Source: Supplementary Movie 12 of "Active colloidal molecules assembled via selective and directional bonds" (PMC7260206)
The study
The authors put micrometre-sized particles in water between two conductive ITO-coated glasses about 50 µm apart, apply a low-frequency AC electric field, and watch how the particles interact and move. They then extend the work from synthetic particles to living cells.

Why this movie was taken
It tests a mixture with only biological "particles": yeast cells (roughly spherical, 3–5 µm across) and E. coli (rods, several hundred nanometres in radius and a few micrometres long), washed into deionised water. No strain or genotype is given. Single panel, plain greyscale optical microscopy on an inverted microscope, with no fluorescent marker. The field is perpendicular to the glass, so it runs along the viewing direction. Labels read "Field Off" and "Field On"; the stated frequency is 300 Hz. Captured and played at 24 frames per second. No clock or scale bar is visible in the first and last frames.

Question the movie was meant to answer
How are the yeast cells and bacteria positioned, and how do they move, without and with the AC field?

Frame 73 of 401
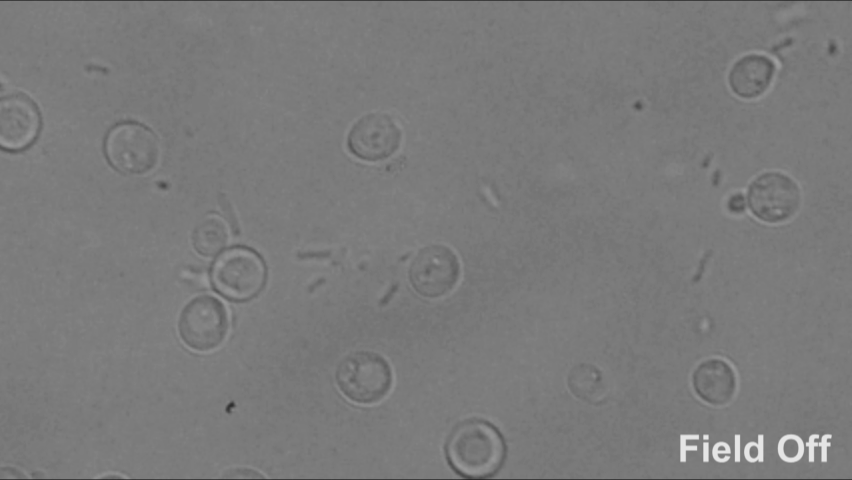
Two walled microbes share a thin layer of deionised water: budding-type yeast, whose round cells show granules and probably vacuoles inside, and much smaller rod-shaped E. coli. Their rigid walls should keep them from bursting in such dilute water. Both kinds of surface are normally negatively charged, yeast through phosphorylated mannoproteins and E. coli through lipopolysaccharide, and low salt makes the surrounding ion clouds thick and easily polarised. Yeast usually settle, while bacteria diffuse or, if their flagella still work, swim.

The experiment asks whether an AC field can bring these unlike cells together. It should polarise the cells and their ion clouds and drive fluid flow along the electrode. In synthetic particles, such flows can draw unequal partners together, and an uneven pair can propel itself.

With the field off, the mixture is dispersed. Most yeast sit alone, apart from a touching group of three and one cell with a small dark body at its edge, perhaps a bud or debris. The E. coli point in many directions, with no common alignment; several lie in open water and a few close to yeast. Some rods are blurred or bright, so they probably lie at other depths. One frame cannot separate swimming from Brownian motion.

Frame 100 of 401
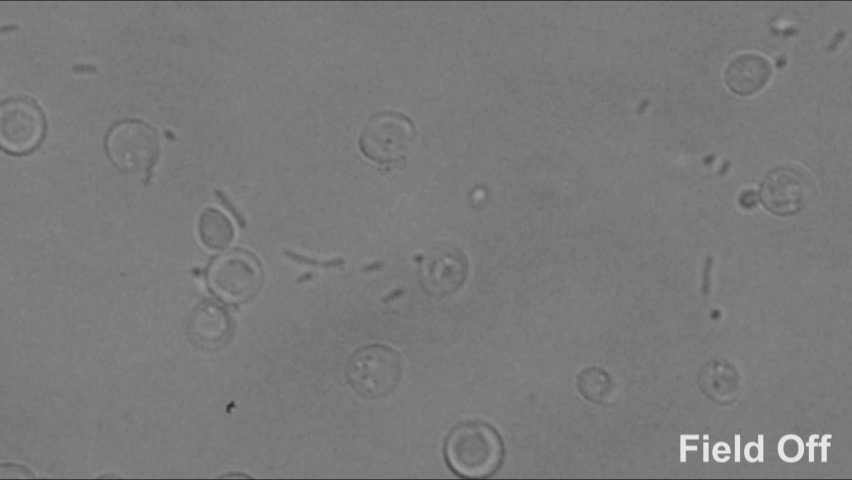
With no field to organise them, both cell types jostle, driven mainly by thermal collisions with water. Over about 1.1 s the E. coli turn and tip more than they travel: the short rod to the right of the yeast trio swings from oblique to nearly upright and then almost flat, while staying beside the same longer rod. Swimming E. coli typically cover tens of micrometres per second, and no rod I can follow does so. This favours Brownian motion, though slow swimming in some cells is not excluded.

Most yeast shift by roughly 0.1–0.2 of a diameter, nearly all slightly to the right, so a slow drift probably adds to their jitter. Three hardly move: the lowest yeast, the trio's middle cell and the upper-right yeast, which probably touch or stick to the glass. The small dark body moves with its yeast, so it is probably attached.

In the last two frames many mobile yeast lose their bright rims together and several dot-like or blurred rods turn into sharp dark ones. The lowest yeast and the dirt on the glass keep their focus, so the cells themselves are probably changing height or tilt. That suggests the field already acts, slightly ahead of its label.

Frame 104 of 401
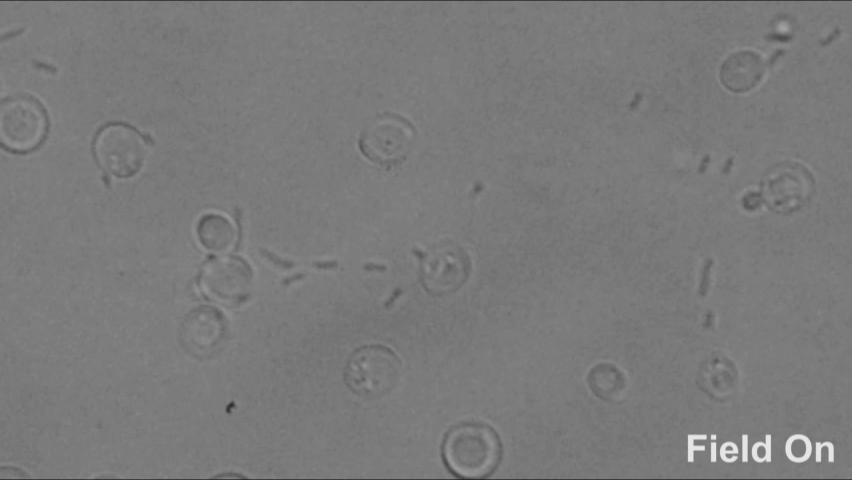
The field starts to pull the two species together almost at once, probably through electrohydrodynamic flow: the polarised yeast and their ion clouds drive water along the electrode and carry nearby E. coli inward. Within about 0.17 s, a free rod travels some three-quarters of a yeast diameter toward the leftmost yeast. Two rods right of the trio separate as the nearer one drifts toward it, and the trio's long rod turns to lie along the upper yeast. The yeast near the left edge shifts about a quarter of its diameter toward the leftmost yeast, while one of its two rods closes in and the other passes around its lower edge; an uneven partner load or attraction between the two yeast could drive this.

Free rods also lie flatter: their average visible length rises by about a quarter, and fewer bright, out-of-focus cells remain. Simple dipole alignment along this field should stand them upright, so flow or wall contact may dominate. The cells began to respond about three frames, roughly 0.1 s, before the label switched, so the label lags the field. Other rods barely move; gathering is only beginning.

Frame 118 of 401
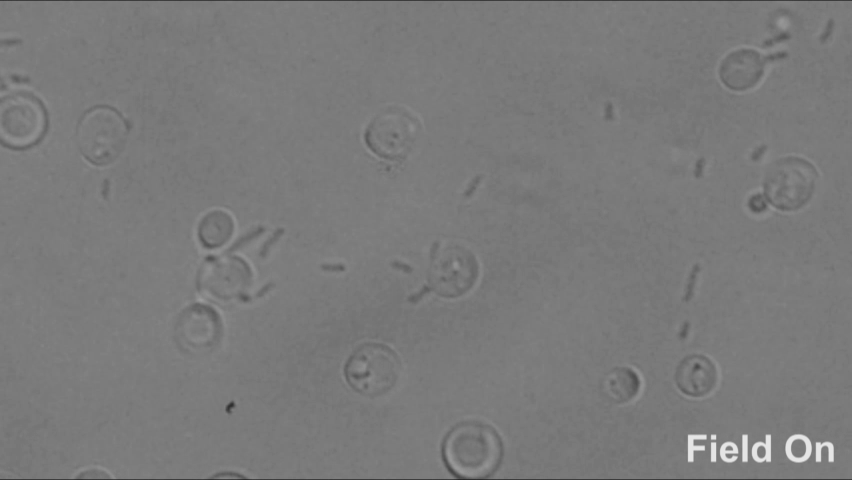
Over about 0.6 s, E. coli gather around particular yeast, as expected if each polarised yeast drives an inward flow along the electrode. At the central yeast, one rod reaches the lower left edge, another follows it in, and a third slides along the upper left edge. Rods right of the trio draw in to its middle cell, and one of the pair beside the yeast with the dark body moves toward that yeast while its partner lags. Many rods point end-on at a nearby yeast, probably because converging flow stretches and turns them.

Yeast also seem to attract yeast. Two cells at lower right close from nearly three diameters apart, centre to centre, to less than two. The yeast near the left edge moves about half its diameter toward the leftmost yeast, keeping its upper rod but leaving the lower one behind. Its trailing rod would fit self-propulsion by an uneven pair, but attraction to the other yeast would send it the same way.

Attachment is still loose: the trio's long rod swings outward. The smaller lower-right yeast's outline turns oval, then round, so this ovoid cell is probably tumbling. Distant rods gather less.

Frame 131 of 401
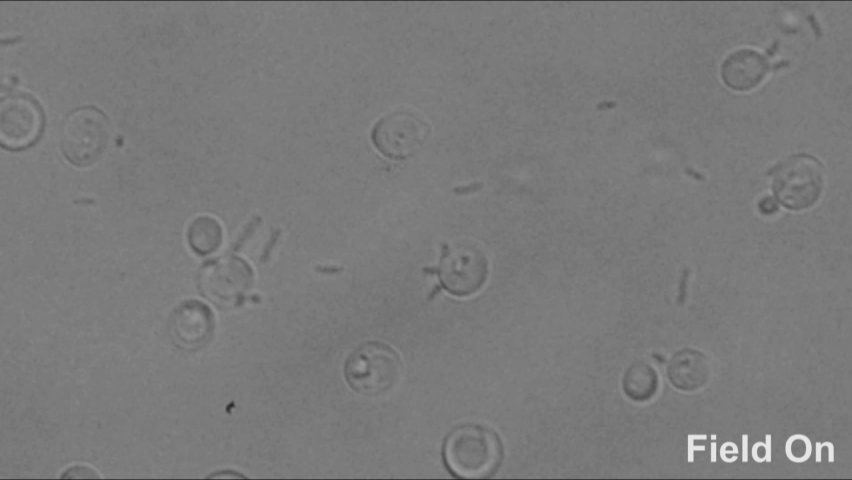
The yeast and E. coli now form mixed clusters, and some move with the yeast in front. The central yeast has three rods, all pointing end-on at its left side, after the last free one docked between the others. This yeast moves steadily rightward by about a fifth of its diameter, and its rods follow. The yeast near the left edge moves left by about a quarter of its diameter, slowing late; its rod trails behind a small gap as a dark dot, probably tipped upright.

Unbalanced electrohydrodynamic flow around unequal partners would send the yeast ahead in both cases. The evidence is not yet clean. The left yeast is also closing on the leftmost yeast, so attraction between yeast could drive it. A yeast above centre, without visible rods, drifts right almost as far as the central one, although the rodless yeast low in the centre barely moves.

The two yeasts at lower right close almost to contact. A rod first reaches the larger one, then lodges in the narrowing gap, perhaps caught by both inflows. Another rod docks on the yeast with the dark body, but its partner mostly turns. The trio's long rods still do not settle, so binding remains weak and reversible.

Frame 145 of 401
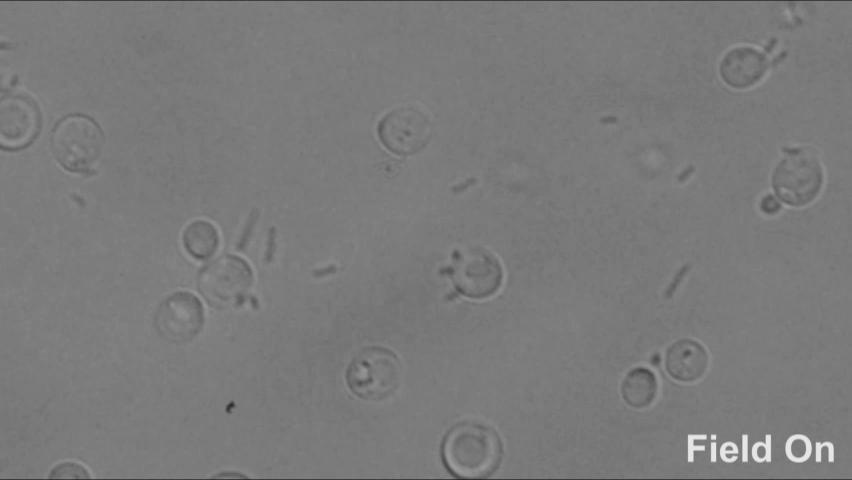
The mixed clusters keep moving while their bonds stay loose. The central yeast carries its three E. coli clustered on one flank and moves about 0.3 of its diameter over roughly 0.6 s, away from the rods, which follow. That is faster than its previous step and fits propulsion by unbalanced electrohydrodynamic flow. But the yeast above centre, with no visible rod, moves right and slightly up by more than 0.2 of its diameter, so rods are not the only source of motion, and its push is unexplained.

The yeast near the left edge slows as it nears the leftmost yeast, leaving a gap of about 0.4 of a diameter. Its trailing rod catches up and slides to its lower side while the yeast moves left and slightly downward. Braking at a set distance fits an interaction between the two yeast at least as well as steering by the rod. On the yeast with the dark body, the rod shifts from the upper left to the top edge, so docked rods can slide over the wall.

Contrary to the closing trend noted earlier, the lower-right yeast stop approaching: their gap widens slightly as the pair rotates. The rod between them ends as a dark dot, probably tipped upright. The trio's lowest yeast likewise pivots around its middle cell. Isolated rods mainly turn.

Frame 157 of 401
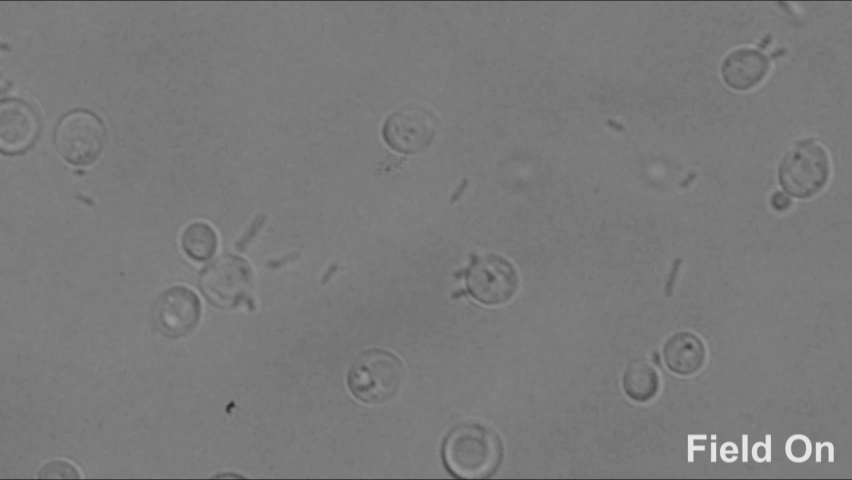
The central cluster now looks like a persistent self-propelled unit. Its yeast moves more than another quarter diameter in about 0.5 s, right and slightly downward, with the three E. coli still splayed along its trailing flank, as lasting unbalanced flow would predict. The rodless yeast above centre, which had been moving the same way, now stays put, so the two are not carried by one stream.

The yeast near the left edge stops its leftward run and holds its spacing from the leftmost yeast. It shifts slightly upward, away from the rod beneath it, but by no more than its jitter without the field, so this says little about steering. The yeast with the dark body moves up and right, toward its docked rod, while the dark body follows; as a larger partner, that body may dominate.

The lower-right yeasts move upward together and their gap narrows slightly, so their attraction fluctuates. The smaller one's sharp outline fades late, probably through tumbling or a height change. Beside the trio, one rod tips through a foreshortened pose and ends pointing at the middle yeast, aligned but undocked.

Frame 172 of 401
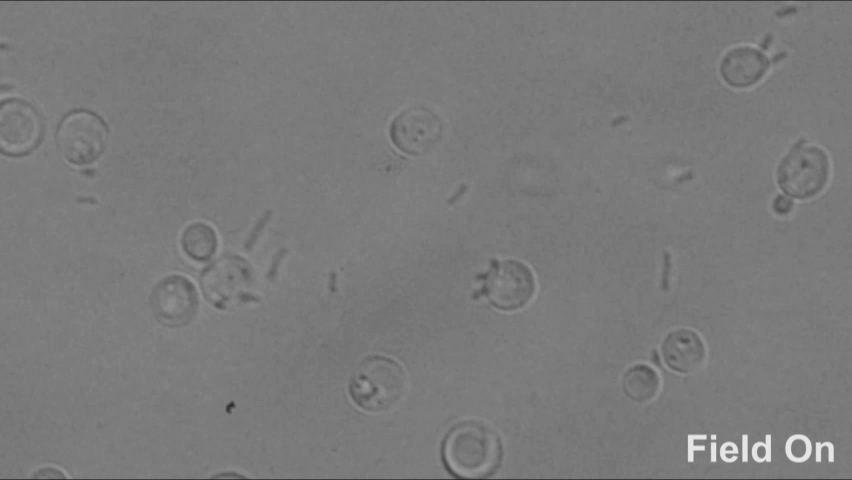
The central cluster is still driving itself, at a steady brisk pace: its yeast covers about a third of a diameter in roughly 0.6 s, right and slightly downward, with all three E. coli behind. At 3–5 µm per yeast, that is roughly 2 µm/s. The lower central yeast without visible rods shifts only about an eighth of a diameter, within thermal range. The rodless yeast above centre again moves right, by about 0.2 of a diameter, but it does so in fits while the central cluster keeps going. Granules inside the central yeast change position while the rods keep their side; the cell may be rolling beneath loosely held rods, or its vacuole contents may be moving.

The upper-right yeast carries two rods on one flank yet barely moves. It hardly moved with the field off either, so it probably sticks to the glass and does not count against propulsion by an uneven load.

The smaller lower-right yeast passes through round and teardrop outlines, supporting tumbling of a tapered, perhaps budding, cell. Beside the trio, the rod that had pointed at the middle yeast swings away, so that alignment was transient.

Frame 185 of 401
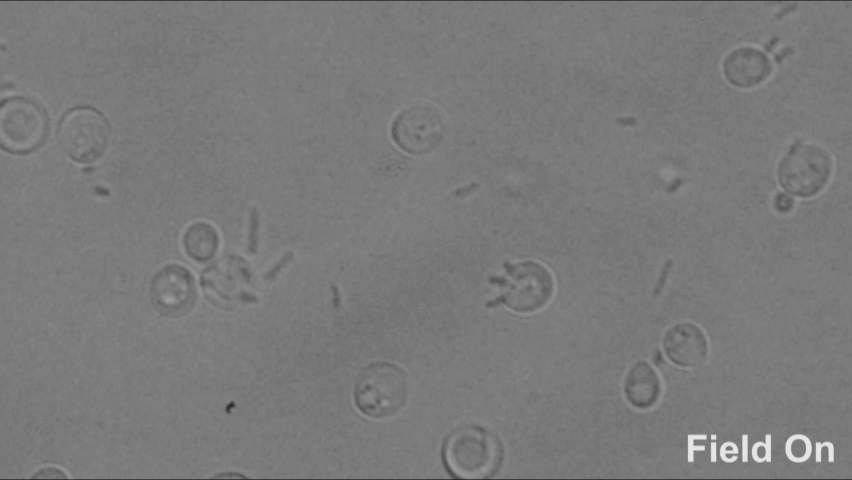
The central cluster keeps its pace and direction: its yeast moves about a third of a diameter rightward in roughly 0.54 s, while most other yeast share only a tiny rightward shift, so bulk drift cannot account for it. The three E. coli still trail, but the lowest fans away from the upper two and lies more lengthwise. Propulsion therefore tolerates rearrangement of the rods, provided they stay on one side, as expected if flow rather than firm adhesion holds the cluster.

The yeast near the left edge hardly moves despite the rod docked beneath it, so one attached rod does not always give visible propulsion. A second rod shifts sideways and upward behind them, shortening and darkening as it probably tips, but does not dock.

At lower right, the smaller yeast goes from nearly round to ovoid, its tapered end toward the rod in the gap. Both yeast keep that rod between them, but their centres move slightly apart, so they are not closing steadily. The trio's lowest yeast pivots upward around the middle cell, by about a fifth of its diameter, without detaching.

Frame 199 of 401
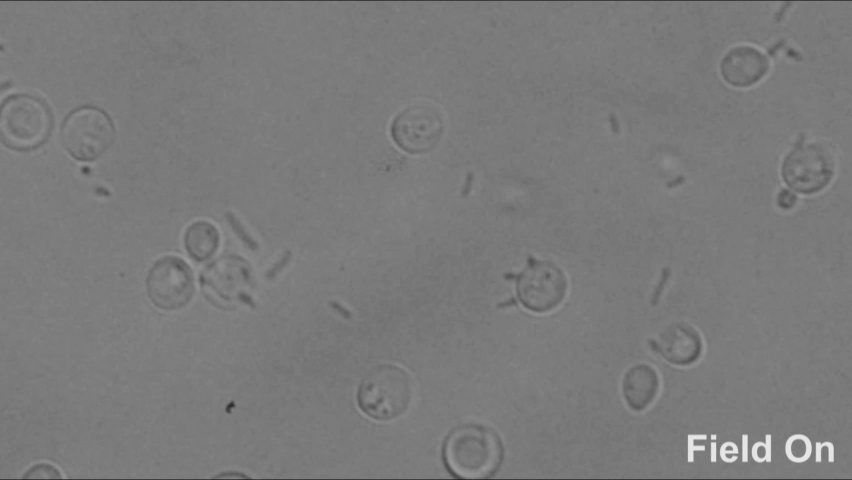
The central cluster still drives itself, but its three E. coli now fan more widely around the yeast's trailing flank. The yeast advances about a quarter of a diameter rightward in roughly 0.6 s, a little slower than before, while its uppermost rod shifts to the top edge and the others stay on the left. A less one-sided load may weaken propulsion, though so small a slowdown could be noise. The yeast's granules rearrange again, fitting either rolling or internal movement.

At lower right, the rod leaves the gap and follows the larger yeast round to its left side, tipping from a dot into a short rod. The smaller yeast goes from ovoid to round and back, so it keeps tumbling. Their spacing hardly changes, so the rod was not needed as a bridge.

The trio's lowest yeast pivots further upward, and its long rod swings to lie obliquely beside the upper yeast. Isolated rods turn strongly with little travel, two going from flat to nearly upright in the image plane, consistent with rotational Brownian motion.

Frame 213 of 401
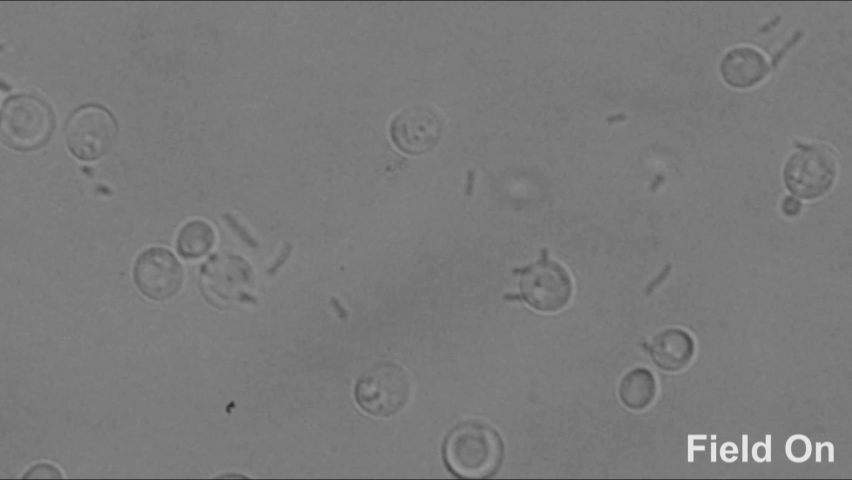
The central cluster slows sharply as its load becomes less one-sided. Its yeast creeps only about a tenth of a diameter rightward in roughly 0.6 s, less than half its previous step. One E. coli now stands end-on at the top edge and two remain on the left. This supports the earlier suggestion that spreading rods weaken propulsion, probably because their flows partly cancel, although sticking to the glass could also brake it.

The trio loosens: its lowest yeast moves up and outward by almost a third of a diameter, accompanied by a smaller shift of the upper yeast. Both draw away from the nearly stationary middle cell, opening a gap. Contact between these yeast is therefore reversible, and the motion is more than pivoting.

At lower right, the larger yeast moves toward its smaller neighbour and the gap narrows. Its rod stays on its left flank, so yeast–yeast attraction probably outweighs any push from the rod. The smaller cell turns round, then ovoid again, still tumbling.

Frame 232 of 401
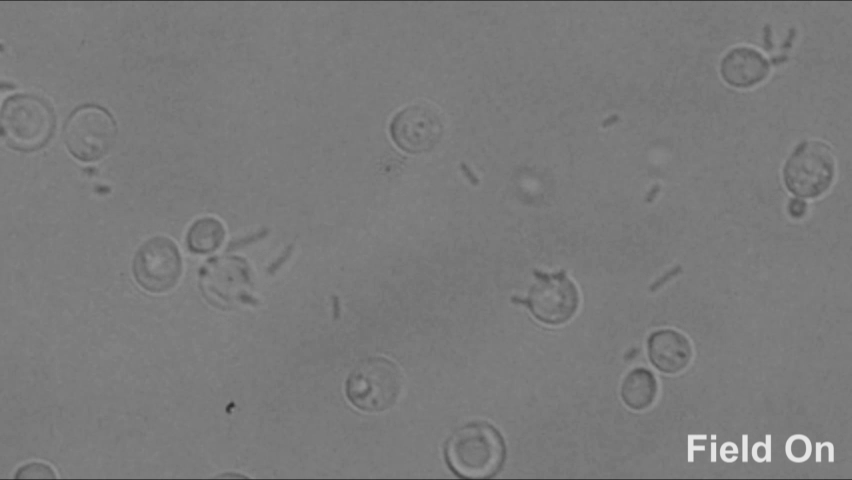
The central cluster picks up speed again and turns, which fits steering by where its E. coli sit. Two rods now crowd together on the yeast's top edge while one stays on the left, and the yeast moves mainly downward and slightly right, over a quarter of a diameter in roughly 0.8 s, gaining pace late. It still leads away from most of its load, so lasting adhesion to the glass is less likely to explain the slowdown.

At the upper-right yeast, the long "rod" hinges into two, probably cells joined or aligned end to end, so three rods lie on one flank. The yeast stays put as it did before the field, probably held by the glass, so it is a poor test of the rule. The lower central yeast without visible rods drifts about a fifth of a diameter, up and left, perhaps thermally.

Binding remains reversible. At lower right, the larger yeast loses its rod while staying close to its neighbour. In the trio, the upper yeast rolls around the middle one, and the long rod swings end-on toward their junction.

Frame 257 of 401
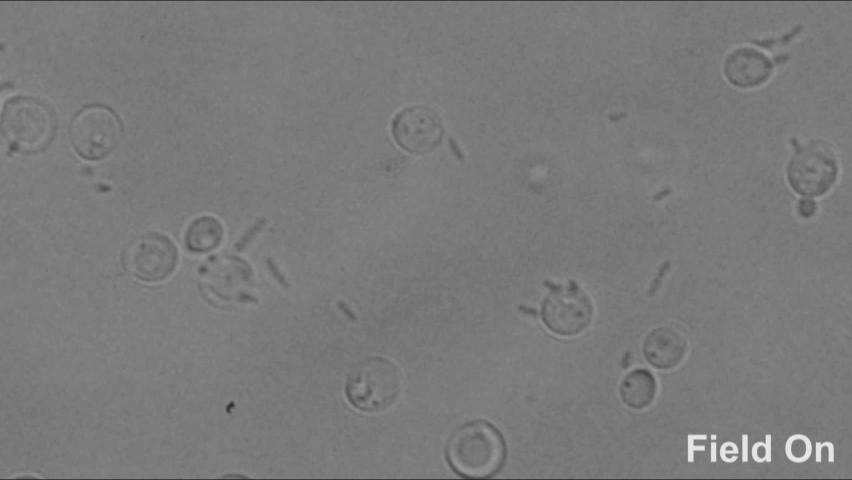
The central cluster again steers away from its load. With two E. coli on the yeast's top edge and one on its left, the yeast moves diagonally down and right, by over a third of a diameter in roughly 1 s. That is about the previous pace, well below the cluster's best, as expected if flows from the spread rods combine into a weaker, oblique push. It slows midway, then speeds up, and its granules rearrange again.

Capture also continues: a free rod beside the yeast above centre travels over half a yeast diameter and ends pointing nearly end-on at its lower right edge. Inward electrohydrodynamic flow probably draws it in, although contact is not certain.

Elsewhere, loose partners mainly reorient. At upper right, the outer rods fold from upright to flatter while their yeast barely moves. At lower right, the rod I described as lost stays close to the yeast pair and turns upright. The trio's left yeast shifts slightly outward and becomes rounder, probably by tumbling.

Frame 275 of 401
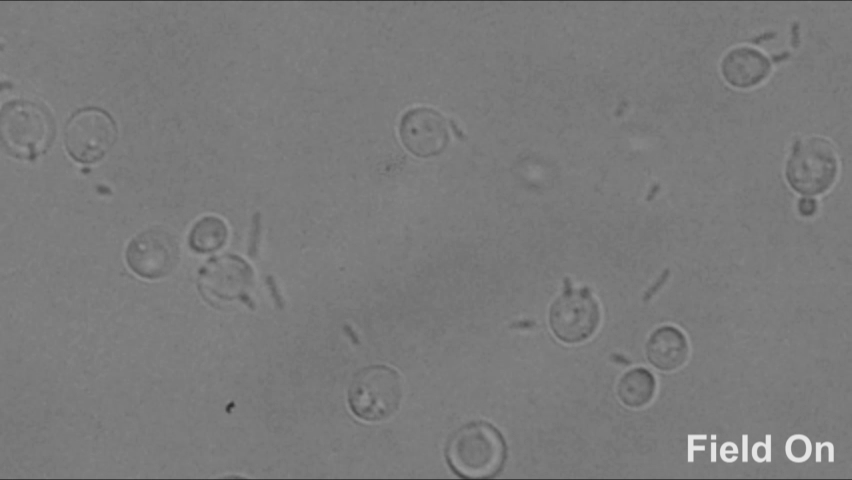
The central cluster loses part of its load, showing how weakly flow holds these cells. Over 0.75 s its yeast creeps down and right by about a sixth of a diameter; the left E. coli then falls behind, opening a clear gap at the end. The two top rods stay, the left one swinging upright. This advance is too small to count as propulsion, since the lower central yeast without docked rods moves downward about as far.

Capture continues elsewhere. A free rod travels almost half a yeast diameter toward that lower yeast, quickening late, perhaps drawn by its inward flow. The rod at the yeast above centre reaches its lower right edge, then shifts up the right flank, so it was captured but not fixed. Another rod slides along the underside of the leftmost yeast.

At upper right, the outer rod turns upright and separates from the inner one, so they were aligned rather than joined.

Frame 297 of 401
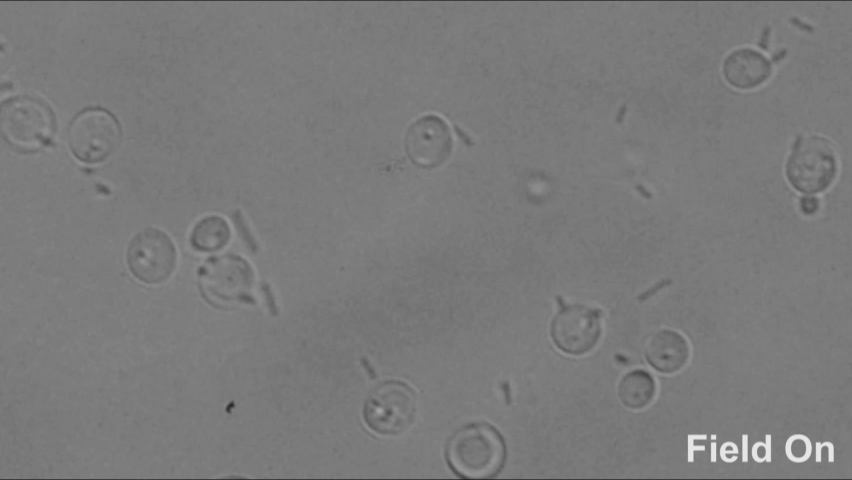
Capture continues, and it may have moved its host. A free E. coli approaches the upper left of the lower central yeast and ends close to its edge, pointing end-on. That yeast hardly moves at first, then shifts down and right by about 0.4 of its diameter, leading away from the rod. This fits propulsion by unbalanced electrohydrodynamic flow, perhaps even across a small gap, but a single step is weak evidence: the yeast wandered up to a fifth of a diameter between frames without rods, and the yeast above centre also moves down by about 0.2 now. The yeast just below has not moved even without the field, so it cannot test drift; the trio and the lower-right pair, which shift less than a tenth, do argue against drift of the whole field.

The central cluster still moves despite its lost rod. Its two remaining rods spread to either side of the top, and the yeast moves almost straight down by about a quarter of its diameter in 0.9 s, as expected if their sideways pushes roughly cancel.

The lost rod drifts away, turns, then speeds downward past a full yeast diameter in total, toward the lowest yeast. Probably that yeast's inflow now captures it, though weak swimming is not excluded. Contact is not yet made.

